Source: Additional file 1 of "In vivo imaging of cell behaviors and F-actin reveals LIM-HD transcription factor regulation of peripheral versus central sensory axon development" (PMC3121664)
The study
The authors film single Rohon-Beard (RB) neurons, sensory neurons whose cell bodies lie in the dorsal spinal cord, in anaesthetised, agarose-mounted zebrafish embryos. Each RB neuron is known to have ascending and descending central axons, which run lengthwise within the spinal cord, and one peripheral axon, which goes to the skin. They study axon behaviour and F-actin, and test what LIM-HD transcription factors do in them.

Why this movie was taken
It is part of the basic description of RB neurons in wild-type embryos, with no LIM-HD disruption. The neuron is labelled by mosaic expression of TagRFP-CAAX, a membrane-targeted red fluorescent protein driven by a neurogenin1 regulatory element (-3.1ngn1), shown here in greyscale. It shows cell shape, not F-actin. Single panel; confocal projections, dorsal-lateral view, anterior to the left. Images every 1:30 to 2:15 min between about 18 and 21.5 h post-fertilization, at 28°C; the printed clock is in minutes. Scale bar 25 µm.

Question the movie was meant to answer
How do the axons of a single RB neuron grow in the living embryo, and do their shape, protrusions and speed of extension change over time?

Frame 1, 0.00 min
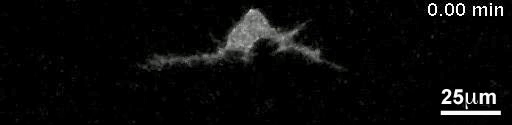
This Rohon-Beard neuron, a touch-sensing cell in the dorsal spinal cord, has already become bipolar and is in the early phase of building its central axons. One stout process runs anteriorly for roughly 35 µm, the presumptive ascending axon, and a slightly shorter one, the presumptive descending axon, runs posteriorly. Once built, such axons carry skin signals along the cord, while a separate peripheral axon leaves the cord to innervate the skin; no process here can yet be identified as that one.

In growing axons generally, actin polymerization pushes out filopodia and lamellipodia, adhesion to the substrate turns some of that protrusion into advance, and microtubules consolidate the shaft behind. TagRFP-CAAX marks only membrane, so it reports the resulting shape rather than the cytoskeleton itself.

Protrusion is not confined to the tips at this stage. The anterior process is broad and ragged, with short spikes along its shaft, a fine filopodium-like projection rises near the anterior side of the cell body, and the base of the posterior process bears a side projection angled away from the main axis. These probably represent exploratory protrusions on a still immature axon. The movie will test whether they persist, and whether shape and extension speed change as the axons grow.

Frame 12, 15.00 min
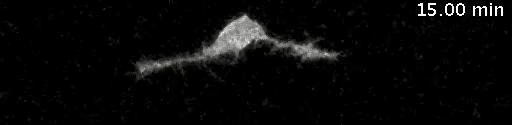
The neuron is remodelling its two young central axons more than lengthening them. Measured from the cell body, the anterior tip makes no net progress in 15 min and the posterior one, after first drawing back, ends only about 3 to 5 µm farther out, although filopodia turn over within minutes. The cell body meanwhile spreads anteriorly into the base of the anterior process.

The side projection at the base of the posterior process shrinks by 1.5 min and is gone by 4.5 min, so it was an exploratory protrusion rather than an established branch. Meanwhile the posterior axon's fine leading tip fades, leaving a blunt, spiky end, and a new tip forms by 7.5 min, pointing more nearly along the cord. Its base becomes smoother and thinner while its distal part stays broad, and the anterior shaft also slims behind a ragged tip. Protrusion is probably starting to concentrate in growth cones as microtubules consolidate the shafts, though a membrane label cannot show this.

That shift is incomplete: fine filopodia still project from the anterior shaft and the underside of the cell body at 15 min. Slow advance may reflect protrusions that fail to gain lasting adhesion.

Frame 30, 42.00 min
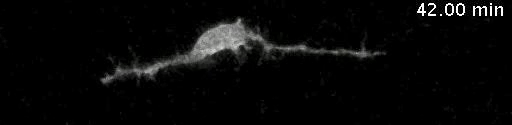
The neuron has moved from remodelling to net axon extension, and its two central axons are maturing at different rates. Relative to the cell body, the posterior axon gains about three times as much length as the anterior one, roughly 23 versus 7 µm, or about 0.8 µm/min for the posterior. It pauses briefly around 24–28 min but is still advancing at 42 min, whereas the anterior axon gains most of its length by 33 min and then stalls.

The faster axon is also the more streamlined: its broad, spiky distal part becomes a thin, straight shaft, with conspicuous filopodia mostly near the tip. The anterior shaft still sprouts spikes. This supports the idea that confining protrusion to the growth cone aids extension, probably through shaft consolidation, but it is only a correlation.

The long filopodium beneath the cell body is lost, while a short dorsal spike, clear by 24 min, persists. By 37.5 min, membrane beneath the posterior side of the cell body curves around dark spaces, perhaps unlabelled neighbours. These protrusions could precede a peripheral axon, but none is established yet.

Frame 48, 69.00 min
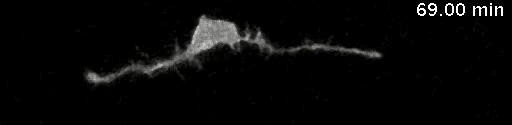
The neuron's two central axons both slow almost to a halt. The posterior axon, which had been the faster, stalls: its tip shifts back and forth by several micrometres and ends only about 2 to 3 µm farther from the cell body. The anterior axon creeps forward by about 4 µm. Its growth cone carries splayed filopodia from about 55 to 64 min, then is compact at 69 min. This weakens the earlier link between a streamlined shaft and fast growth, because the smoother axon now grows no faster than the spiky one; adhesion or guidance at the tip may limit it.

Protrusion continues near the cell body. The base of the posterior axon repeatedly sends up short filopodia, and a long fine one reaches ventrally at 60 min but is gone by 69. A ventral spike from the cell body lengthens until about 64 min, then shortens, so no peripheral axon is established. The dorsal spike also proved transient, retracting by 60 min, while the domed cell body became angular, perhaps moulded by neighbours or cortical tension.

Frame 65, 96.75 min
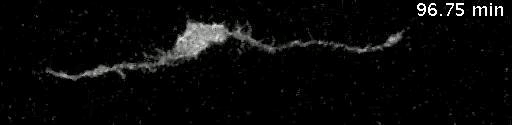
The neuron's posterior axon ends its stall and both central axons lengthen again, but with different rhythms. From the cell body, the posterior axon gains about 11 µm by 94.5 min, some 0.4 µm/min. It then appears about 6 µm longer in the single interval to 96.75 min; image grain, cell-body outline and side filopodia all change at that step, so changed acquisition or an unclocked gap could exaggerate it. The anterior axon gains perhaps 10 to 15 µm, mostly in a burst between 78 and 82.5 min. Before that burst, its growth cone turns dorsally, then splays and extends a fine anterior filopodium at 78 min. New axon then lies along a similar path, so a filopodium that gained adhesion was probably engorged and became the new leading segment, leaving a kink behind.

The posterior growth cone alternates between spread and slender forms while advancing, and by 96.75 min it is enlarged and angled dorsally, perhaps steering. The earlier stall was thus a reversible pause.

Side protrusions remain transient. A ventral spike where the cell body meets the posterior axon is longest near 82.5 min and gone by 87, and a looping anterior-shaft filopodium lasts from about 82.5 to 90 min. A spike on the cell body's anterior side is still distinct at 94.5 min but not at 96.75. No peripheral axon is established.

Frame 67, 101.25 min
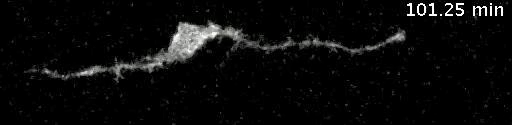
The neuron keeps extending both central axons while its cell body is drawn out toward the posterior axon. After allowing for a shared shift of the whole cell, the posterior axon gains only about 2 to 4 µm. Its enlarged growth cone condenses into a compact tip as the shaft behind it thins, consistent with advance followed by consolidation. The anterior axon gains about 5 µm at most, nearly all of it a faint, fine leading protrusion that looks splayed by 101.25 min. Its thicker shaft barely lengthens, so this may be exploratory membrane rather than established axon. The kink left by the earlier burst stays in place relative to the cell body, suggesting that new length is added ahead of it.

The posterior side of the cell body narrows into a tapering neck above a ventral concavity, probably through cortical tension or crowding by unlabelled neighbours. Dorsal filopodia at the posterior axon's base shrink by 101.25 min, while a faint ventral thread becomes visible below that base. A ventral spike on the anterior shaft lengthens at 99 min, then shortens and looks forked. It persists at one site. Both ventral protrusions are still short, and neither yet qualifies as a peripheral axon.

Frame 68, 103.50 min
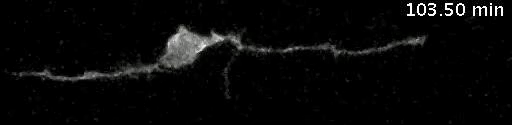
The neuron now has a third, ventral process, the first real candidate for a peripheral axon. It is thin and beaded, longer than the cell body is wide, and appears to arise from the base of the posterior axon, where a short ventral stub and faint specks already lay at 101.25 min. In other work, RB peripheral axons can branch from a central axon, but whether this one persists and leaves the cord is still to be seen.

Both central axons are also clearly longer relative to the cell body, and the posterior shaft is straighter. The anterior axon's faint leading protrusion is now a continuous thin segment, so it was probably becoming axon rather than only exploring. The forked ventral spike on the anterior shaft is gone, and the cell body is rounder with a slimmer posterior neck.

These jumps are large for 2.25 min, and image grain drops abruptly, so changed acquisition or an unclocked gap could exaggerate the speed and apparent suddenness.

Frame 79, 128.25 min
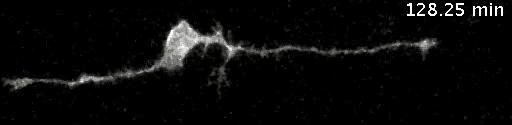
The neuron is consolidating its ventral process into a probable peripheral axon, rather than lengthening it. Its thin, beaded thread thickens from the base outward: a stout proximal segment forms by 112.5 min and a bulbous tip by 119 min. The thread's fine distal third is drawn back meanwhile, by about 7 µm at 119–124 min; the tip then splays into a branched growth cone whose new filopodia restore the original reach by 126 min. Cytoplasm and microtubules have probably filled the proximal part of an exploratory filopodium, as in growth-cone engorgement, while its unfilled end was withdrawn. Its 25 min persistence sets it apart from the earlier transient spikes, though exit from the cord cannot be judged without labelled surroundings.

Both central axons advance little. The posterior axon gains roughly a third of a cell-body width, while the anterior tip first draws back, then swells into a growth cone and recovers. This slow pace strengthens the suspicion that the 103.5 min jump was exaggerated.

Anterior-shaft filopodia still come and go, but protrusion is busiest at the posterior axon's base, with a long dorsal filopodium and, by 128 min, a small ventral spike from the neck.

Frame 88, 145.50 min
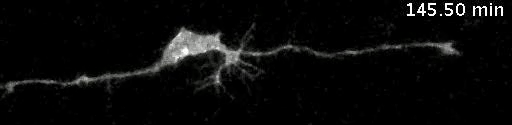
The neuron's cell body is spreading into the neck at the base of the posterior axon, so the peripheral branch point now sits close beside it. From about 135 min the neck widens until it merges with the soma by 144 min, while the dorsal apex of the soma flattens and its ventral bulge shrinks. Cytoplasm is probably being pushed or pulled posteriorly by cortical contractility or tension from the axons. The neck's ventral spike is lost as this happens.

The branch point itself becomes a hub of protrusion, radiating many filopodia by 141–145.5 min, including a long dorsal one. The presumptive peripheral axon persists and its tip splays more widely, but it gains no clear length, suggesting that it is exploring rather than advancing.

The posterior axon advances fairly steadily, by roughly half a cell-body width, behind a flaring growth cone. The anterior shaft thins and smooths as its growth cone moves to the edge of view, so its extension can no longer be measured fully.

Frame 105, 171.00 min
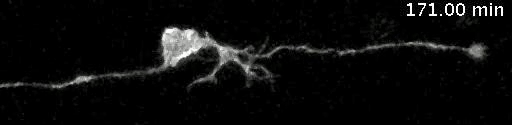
The neuron is turning the filopodial hub at the base of its posterior axon into a branched ventral arbor, probably peripheral. Among many fine filopodia, a posteriorly directed ventral one persists from about 154 min, thickens and forks, while the original ventral process simplifies into a smoother, anteriorly bent branch. Selective stabilization, with microtubules perhaps invading the survivors, would explain this. The arbor reaches no further ventrally, so it is elaborating more than advancing. The long dorsal filopodium bends, loops by 162 min and is then lost.

The posterior axon gains roughly 12 µm, about 0.5 µm/min for the growth cone itself. Between 150 and 163.5 min the flared growth cone becomes slender and sends a fine leading protrusion ahead at about 1 µm/min. That protrusion is drawn back by 165 min while the thicker cone follows, and the tip is rounded by 171 min, so leading membrane and consolidated axon advance out of step. The anterior tip is out of view, but its shaft is smoother.

The cell body draws in its anterior taper, becoming wedge-shaped and then more compact. A narrow neck again separates it from the branch point, so the earlier merger was transient, probably reflecting shifting cortical tension.

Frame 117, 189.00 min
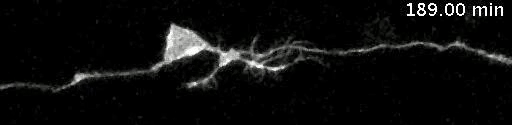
The neuron is selecting among its arbor's branches, and the favoured one now grows posteriorly beside the posterior axon rather than farther ventrally. A long ventral filopodium from this branch, prominent at 174 min, thins and is lost by 183. Meanwhile the posteriorly directed fork brightens from about 180 min, and by 189 min it is a stout, smooth segment whose fine filopodia fan posteriorly and dorsally, overlapping the central axon. Microtubules have probably stabilized one filopodium while its competitors collapsed. The branch may be following the central axon, but a projection cannot show contact or whether it has left the cord. Calling this a ventral arbor was therefore too narrow, and its peripheral identity stays probable. The anterior branch persists without clear lengthening, its tip thicker and fringed.

The posterior axon keeps advancing at about 0.5 µm/min without a clear pause: its rounded growth cone elongates by 177 min, turns ventrally, becomes slender by about 183 min and leaves view at about 184.5 min. The cell body sharpens into a dorsal point, perhaps under tension or crowding.

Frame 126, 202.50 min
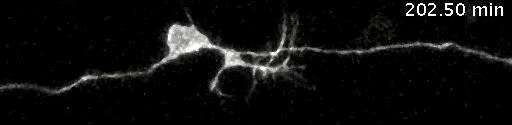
The neuron keeps its central axons quiet and concentrates protrusion in the probable peripheral arbor, whose two branches both redirect. The anterior branch loses its forward-pointing end between about 193 and 198 min, while filopodia at its bend survive. By 201 min it points ventrally, with a fine filopodium curling from its tip at 202.5. It has probably turned by collapse of one side of its growth cone and stabilization of the other.

The posterior branch stops lengthening as a single segment and splays. Dorsal filopodia rise from 193.5 min and, by 198, extend well past the central axon, one thickening by 201, while others fan posteriorly and ventrally. That crossing weakens my suggestion that this branch follows the central axon, although overlap in projection does not prove contact.

The central shafts stay smooth, and the swelling near the anterior kink flattens, consistent with consolidation; their tips are out of view. Between 198 and 201 min the cell body loses its dorsal point, rounds and sends up a fine dorsal filopodium, probably as tension or crowding eases.

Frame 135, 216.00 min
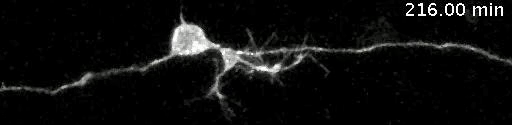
The neuron's probable peripheral arbor resumes growing by replacing exploratory filopodia with thicker new segments on both branches. The posterior branch's long dorsal filopodia fade by 210 min as a different, obliquely posterior process appears. This brightens and thickens by 216 min, its tip splaying filopodia across and beyond the central axon. A favoured protrusion has probably been engorged and stabilized while its neighbours collapsed, although shorter dorsal filopodia reappear nearer the base.

The anterior branch straightens ventrally. Its tip forks by about 210 min, then spreads into a growth cone whose ventral protrusions reach well over half a cell-body width farther by 216 min. Much of that gain is fine membrane, so it is not yet consolidated axon, and exit from the cord remains unproven.

The central shafts stay mostly smooth, but the swelling near the anterior kink returns, so its earlier flattening did not mark lasting consolidation. The cell body stays rounded, and its dorsal filopodium persists.

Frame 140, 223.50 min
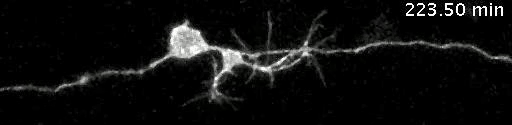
The neuron's two arbor branches now diverge: the posterior one builds up its new segment, while the anterior one loses its recent ventral gain. The anterior branch still points ventrally at 219 min, but that end collapses by 220.5, leaving long filopodia directed anteriorly and posteriorly. By 223.5 min these are shorter and surround a compact tip. The ventral growth reported at 216 min was therefore largely exploratory, probably lost because its adhesions or microtubules were not stabilized. Another fine process from this branch arcs back dorsally toward the neck and brightens through 223.5 min, so the branch keeps some membrane while giving up its ventral lead.

The posterior branch thickens up to the point where it overlaps the central axon, with parallel strands visible by 223.5 min. Its tip gains little ground but radiates filopodia dorsally, posteriorly and ventrally, the ventral one longest from 220.5 min, as if sampling several routes. Another dorsal filopodium nearer the base peaks at 222 min and then shortens.

The cell body's dorsal filopodium becomes short and blunt, then shrinks to a stub, so it too was transient. The central shafts remain stable.

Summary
Rohon-Beard neurons carry touch signals from skin to spinal cord. This neuron builds its central axons first, then a probable peripheral arbor, the order known for these cells (PMC5397401). In growing axons generally, actin drives protrusion while adhesion and microtubules convert some of it into lasting shaft. Only membrane shape is visible here.

At 0–15 min, two short, ragged central axons remodel with little net advance. The posterior axon then extends quickly until 42 min, both nearly stall by 69 min, and both resume by 97 min, the anterior one mainly in a burst at 78–82.5 min. Their shafts become smoother, and both tips eventually leave view.

A ventral process is clear at 103.5 min, from the base of the posterior axon. It persists and thickens by 128 min, then branches by 171 min. The arbor repeatedly sends out filopodia, stabilizes a few and loses the rest: its posterior branch thickens from 180 min, while its anterior branch loses recent ventral growth by 220.5 min. The cell body alternates between angular and rounded forms.

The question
The movie answers this partly. Shape and protrusion clearly change: central axons begin broad and spiky (0 min), then become long and thin, with protrusions mostly near the tips (128–223.5 min). Speed changes too, but in runs and pauses rather than a steady rise. From the cell body, the posterior axon grows at roughly 0.8 µm/min (15–42 min), 0.2 (42–69), 0.4 (69–94.5), 0.3 (103.5–128) and 0.7 (150–181.5). About 20 µm more appears between 94.5 and 103.5 min, nearly all in two steps where image grain changes abruptly, so that gain cannot be read as a true speed. The anterior axon gains about 7 µm by 69 min and 20 µm by 128. The late posterior run is sustained but no faster than the early one, and the smooth axon's stall shows that shape alone does not set speed. Other work describes central axons at these ages as extending rapidly while bundling with other central axons (PMC5397401); such neighbours are unlabelled here. The probable peripheral arbor stays filopodia-rich and, at its ventral side, remains within about 25 µm of its branch point. In a sister wild-type movie of the same study, similar filopodial clusters linger near the cell before one branch runs more than 50 µm ventrally. This movie probably stops before that stage; exit to skin is never shown, and this is one cell.

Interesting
First, the ventral process arises where the posterior axon's base had long been protrusive (57 min onward). RB peripheral axons most often branch from a central axon near the cell body (PMC9596160), so this region may be primed, for example by local actin assembly. In the study's F-actin movie of another wild-type neuron, the reporter is bright at the ventral base of the posterior axon before a ventral protrusion grows there, which fits. Yet in the sister membrane movie one such cluster disappears and the lasting branch forms elsewhere, so a protrusive site is not a commitment. Imaging F-actin and microtubule plus-ends together across many cells, then locally inhibiting actin assembly, would test it.

Second, the two central axons do not always grow together: the posterior one runs on at 33–42 min while the anterior stalls, and the anterior bursts at 78–82.5 min while the posterior keeps a slower pace. Each growth cone may respond to local adhesion or guidance rather than one cell-wide programme, although both slow at 42–69 min. I am fairly confident of the asynchrony, less of its cause. Tracking many neurons with labelled neighbours, and laser-cutting one axon to see whether the other changes speed, would separate these.

Third, the cell body changes shape repeatedly, merging with the neck at 144 min and rounding by 201 min. Axon tension, cortical contractility or crowding could explain this; confidence is low. Myosin imaging, inhibition and axon cutting could distinguish them.

